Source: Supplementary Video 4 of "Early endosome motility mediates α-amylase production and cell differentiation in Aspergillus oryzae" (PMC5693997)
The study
The authors look for the A. oryzae counterpart of Hook, a protein that in other filamentous fungi links early endosomes to motor proteins on microtubules. They name it AoHok1, tag it, delete its gene, and study early endosomes, other organelles, protein secretion and cell differentiation.

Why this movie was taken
It is part of the first characterisation of AoHok1. The strain expresses AoHok1 fused to EGFP from its own locus, so the signal reports the protein at its endogenous level; the gene is not deleted and no drug treatment is described. Living hyphae, grown at 30 °C for about 20 h in a glass-base dish, were imaged on a Leica SP8 confocal microscope with a 100× objective. Single greyscale panel; brighter means more EGFP fluorescence. The printed clock runs from 0 to 19.760 s over 77 frames, about 0.26 s apart. Scale bar 25 µm.

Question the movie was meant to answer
How is AoHok1-EGFP distributed in the hypha, and does its signal change position over time, and if so, how?

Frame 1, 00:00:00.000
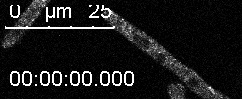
Hyphae of A. oryzae are long, tip-growing tubes, and diffusion alone distributes large cargo poorly along them, so motors haul early endosomes both ways on microtubules. In A. nidulans and Ustilago maydis, Hook proteins act as the adaptor: the C-terminal part attaches to the endosome through partner proteins, while the rest engages dynein-dynactin and, in Ustilago, also influences kinesin-3. Dynein carries endosomes toward microtubule minus ends, generally away from the tip near the apex, and kinesin-3 carries them back. The movie asks whether AoHok1, tagged at its own locus, behaves like such an adaptor. Endosome-bound protein should appear as spots making long, directed runs at a few micrometres per second, whereas unbound protein should stay a diffuse haze.

At time zero, AoHok1-EGFP is present throughout the cytoplasm of the hyphae, with no strong accumulation at the rounded end visible at left. The signal is mottled: fine bright grains sit on a dimmer haze, and one brighter spot lies in the long hypha near its lower end. Darker patches are probably nuclei or vacuoles that exclude the protein. The grains may be endosome-bound AoHok1, but with signal this weak many could be detector noise, and a single frame cannot show movement.

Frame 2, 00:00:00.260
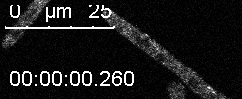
AoHok1-EGFP keeps the same overall distribution over this quarter second, a cytoplasmic haze filling the hyphae with no new accumulation at the visible rounded end. The exception worth following is the brighter spot near the lower end of the long hypha. It persists at nearly the same place and now appears as a short pair of bright points lying along the hyphal axis. Persistence makes it a better candidate than the other grains for AoHok1 concentrated on a real structure, probably one or two early endosomes.

Most fine grains have rearranged and cannot be matched between frames, including a bright one newly seen at the edge of the long hypha, so detector noise explains many of them. An endosome moving at 2–3 µm/s would cover only about 0.5–0.8 µm in this interval. The elongated spot could therefore reflect the start of a run, a second particle, or flicker; directed transport is not yet shown.

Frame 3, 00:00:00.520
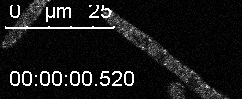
AoHok1-EGFP may be starting to show the behaviour expected of a motor-carried protein, though only in one place. The leading member of the bright pair near the lower end of the long hypha has moved about 0.5 µm along the hyphal axis toward the hypha's upper part, roughly 2 µm/s, within the range of early endosomes hauled along microtubules in other filamentous fungi. The trailing member has dimmed but is still there, about 2 µm behind. One step cannot establish a run: one particle may have dimmed or left focus while another brightened. The hypha tapers to a rounded end under the scale label, so this step points toward what is probably its tip. If so, and if microtubule plus ends face the tip as in related fungi [PMC7649786], kinesin-3 would be the likelier motor, but neither point is shown here.

Elsewhere the protein still fills the cytoplasm as a weak haze, which probably includes unbound AoHok1. New bright points at the edges of the long hypha have no secure partners in the previous frame, so they could be arriving endosomes or noise.

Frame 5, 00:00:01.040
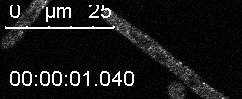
The AoHok1 particle near the lower end of the long hypha now behaves more like motor-carried cargo. It stayed almost in place until 0.780 s, then moved about 0.9 µm along the hyphal axis, roughly 3 µm/s, toward the upper part of the hypha as in its previous step. Two steps in one direction separated by a pause fit an early endosome whose motors engage intermittently with a microtubule, though swapping between neighbouring particles remains possible. The hypha itself did not shift, so drift is not the cause.

At 0.780 s, this particle headed a row of bright points along the hyphal edge, and one of them still follows it about 2 µm behind at 1.040 s. Two endosomes may therefore be travelling on one microtubule track there. Bright points farther up the same edge cannot be matched securely between frames. The diffuse cytoplasmic pool is unchanged over this half second. Both steps lead toward the hypha's tapered upper end, probably its tip.

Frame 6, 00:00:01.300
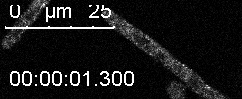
A second AoHok1 particle probably takes over as the brightest one near the lower end of the long hypha. The leading particle of 1.040 s has faded, and the brightest AoHok1 signal is now a short row of points along the same edge, more than 1 µm behind where the leader sat. A reversal of the leader would need about 5 µm/s. The follower offers a simpler source: it lay about 2 µm behind the leader, and a step of some 0.9 µm in the leader's direction, 3–4 µm/s, brings it here. Two carriers moving the same way along one edge would fit endosomes sharing a microtubule track, which is not labelled here. Early endosomes in other filamentous fungi do reverse, so a turn is not excluded.

Farther up this edge, another bright point has shifted about 0.7 µm down the hypha, near 3 µm/s. If it is one particle, AoHok1 is travelling both ways along the same edge. The cytoplasmic haze persists, and the rounded end of the left hypha shows no accumulation.

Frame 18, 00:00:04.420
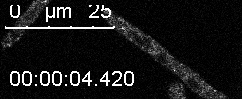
AoHok1 now makes a sustained run and a reversal. From 1.300 to 2.860 s the particle near the lower end of the long hypha moves about 4.3 µm up the upper edge, about 2.8 µm/s, found in nearly every frame. It then turns and moves about 1.6 µm back down by 3.640 s, near 2 µm/s, hesitates, and is lost after 3.900 s, when it either left focus or dimmed. A run of this length and speed, confined to one edge, is what cargo on a microtubule would do and diffusion would not. The turn fits an early endosome passing from one motor to the opposite one; in other filamentous fungi dynein and kinesin-3 share this cargo. Two other points on the same edge probably move down the hypha at about 2 µm/s between 1.040 and 2.340 s, so traffic there runs both ways.

The haze keeps its hypha-wide distribution but dims. The rounded end of the left hypha has lost about a quarter of its signal, while the short hypha touching the long one has hardly changed. Photobleaching, partly refilled by mobile protein from outside the field, would explain that difference. AoHok1 has not built up at the rounded end.

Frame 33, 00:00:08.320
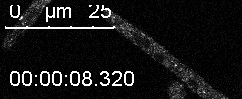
AoHok1 is being carried toward the rounded end of the left hypha. A bright concentration on the hyphal edge, absent at 4.420 s, is about 11 µm behind the end at 6.760 s and about 7.5 µm behind it at 8.320 s, advancing in almost every frame at roughly 2.2 µm/s. It is the brightest and most persistent spot so far, and its streak shape along the axis suits a small cluster of endosomes or an elongated one. If this end is a growing tip, with microtubule plus ends facing it as in related fungi [PMC7649786], kinesin-3 would be the expected motor. The movie labels neither motor nor microtubule.

In the long hypha, a fainter spot probably travels about 4 µm down the axis between 6.500 and 8.320 s, near 2 µm/s, ending a little below midway. Its single frames are close to noise, but the path is consistent over eight frames. The haze continues to dim in the left hypha, probably through bleaching, and AoHok1 still has not accumulated at the rounded end.

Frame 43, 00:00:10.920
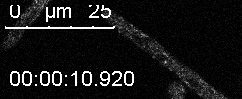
The AoHok1 carrier in the left hypha reverses before reaching the rounded end. It advances to about 5.5 µm from the end by 9.100 s, holds there until 9.880 s, then retreats along the same edge to about 8 µm by 10.920 s, near 2.4 µm/s and dimmer. A pause of nearly a second followed by opposite movement at similar speed suits an endosome whose motors switch; in Ustilago, endosomes usually pause before dynein binds and turns them back [PMC4148197]. AoHok1 stays on the cargo through run, pause and return, as expected of an adaptor serving both directions.

The long hypha shows the same behaviour. On its upper edge a spot runs about 3 µm down between 8.320 and 9.360 s, near 3 µm/s, then turns and goes about 3 µm back up by 10.920 s, near 2 µm/s. Near midway another spot moves up until 10.400 s and then slows to a creep of about 0.7 µm. These hyphae therefore carry AoHok1 both ways. The diffuse pool is dimmer, and no hyphal end gathers AoHok1.

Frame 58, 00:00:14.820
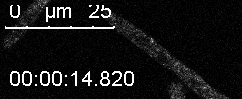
AoHok1 moves by repeated runs, pauses and turns in the long hypha. The upper-edge spot that was heading up at 10.920 s probably continues to about 7.5 µm from the hypha's tapered end by 11.700 s, pauses there for roughly a second, then reverses. It creeps, then runs about 4 µm down the hypha between 13.520 and 14.820 s, near 3 µm/s. The midway spot that had stalled at 10.920 s probably also leaves downward, covering about 4 µm by 12.480 s.

A third spot near midway holds position from 13.780 to 14.040 s, then moves down about 1 µm by 14.300 s and nearly 2 µm by 14.560 s, averaging 3–3.5 µm/s, and is faint but still in line at 14.820 s. Near the lower end, a spot shifts about 0.7 µm downward between 14.300 and 14.560 s. The hypha itself stays put, so drift does not explain these shifts. With the earlier upward runs, they make AoHok1 traffic bidirectional, at speeds known for early endosomes. Away from the tapered end is the direction dynein would give, if that end is the tip. The haze persists, dimmer, with no build-up at the rounded ends.

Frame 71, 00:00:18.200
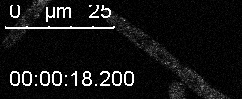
The directed AoHok1 run seen at 14.560 s continues. The spot reaches about 3 µm below its starting point by 15.080 s, where it is bright again, pauses within about half a micrometre until 16.120 s, then moves a further 2 µm down the long hypha by 16.900 s, near 2.5 µm/s. It stops there: spots in nearly the same place at 16.900, 17.420 and 17.940 s are probably this cargo, flickering in and out of detection. In about 3 s AoHok1 has thus been carried some 5.5 µm in one direction, in two runs separated by a one-second pause, as expected of an endosome whose motors detach and re-engage. The bright point about 2 µm farther up at 18.200 s would need about 8 µm/s to be the same cargo, so it is probably separate or noise.

A spot nearer the lower end stays within about half a micrometre from 14.820 s to nearly 18 s, so some AoHok1-bearing structures remain parked while others travel. In the left hypha a faint spot recurs about 10 µm behind the rounded end from 17.160 to 17.940 s. The end itself remains without accumulation, and the haze is now markedly dimmer there.

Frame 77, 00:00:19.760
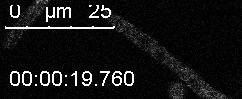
AoHok1-EGFP ends the movie in the same hypha-wide pool, but dimmer: the cytoplasmic signal has fallen by about 40% overall. The rounded end of the left hypha has lost some 60%, the upper half of the long hypha about half, its lower end 20–30%, and the short hypha beside it less than 20%. Photobleaching is the likely cause. Where hyphae continue outside the field, unbleached protein could diffuse in and refill the pool, so the uneven loss hints that much of it is mobile; a change of focus could also contribute.

In the lower half of the long hypha, the cargo parked until about 18.200 s may have moved on some 2 µm, because a bright spot stands there at 18.980 s and recurs within about 1 µm at 19.240 and 19.500 s. The weaker signal makes this link uncertain. A spot about 3 µm farther up at 18.720 s is probably not its source, since joining them would require over 10 µm/s. No end of any hypha has gathered AoHok1. This movie alone identifies neither the cargo nor the motor; an endosome marker and motor mutants would be needed.

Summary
In filamentous fungi such as *A. nidulans* and *Ustilago*, Hook adaptors link early endosomes to dynein and kinesin-3, which haul them along microtubules. Here AoHok1-EGFP, made at its endogenous level, fills the cytoplasm as a weak, mottled pool, probably including unbound protein, and faint spots travel through it both ways. In the long hypha, a spot runs about 4.3 µm up one edge at about 2.8 µm/s (1.300–2.860 s) and turns back. In the left hypha, the brightest spot approaches the rounded end from about 11 to 5.5 µm (6.760–9.100 s), pauses until 9.880 s and retreats. In the long hypha, one upper-edge spot moves down, up (turning at 9.360 s), and probably down again (13.520–14.820 s), while another covers about 5.5 µm downward in two runs (14.040–16.900 s). Other spots stay parked. The hyphae stay put, the pool dims by about 40%, and AoHok1 does not build up at any visible end.

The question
The movie answers it, though the signal is weak. AoHok1-EGFP lies throughout the hyphal cytoplasm, with faint spots and no accumulation at the ends (compare 0, 4.420 and 19.760 s). The spots move bidirectionally along the hyphal axis at roughly 2–3 µm/s, in runs of about 2–6 µm broken by pauses and reversals (1.300–3.640, 6.760–10.920 and 13.520–16.900 s). Single frames are close to noise, so several links are only probable, but the clearest paths hold over eight or more frames. The cargo and the motors are not identified. Early endosomes are the likely cargo, since AoRab5-labelled ones in a companion movie also run both ways.

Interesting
First, carriers turn without a long stay at the end: the left hypha's spot reversed about 5.5 µm short of it after a pause of under a second. I am fairly sure of the reversal, less sure that this end is a growing tip. In related fungi, plus ends face the tip, with kinesin-3 carrying endosomes in and dynein out [PMC7649786]; in *Ustilago*, endosomes usually pause before dynein turns them [PMC4148197]. Imaging AoHok1 with labelled dynein at identified tips would test this.

Second, much AoHok1 may be unbound and mobile. The pool dims most at the left hypha's closed end (about 60%) and least in the short hypha that leaves the field (under 20%), as bleaching with refilling from outside would give. Confidence is moderate, because focus change could contribute. Photobleaching recovery and fractionation would help.

Third, several runs follow one edge of each hypha (1.300–3.640 and 8.320–14.820 s in the long one), in both directions. Endosomes may share cortical microtubule tracks. Confidence is moderate, since tracks are unlabelled; imaging AoHok1 with labelled tubulin, then depolymerising microtubules, would test it.

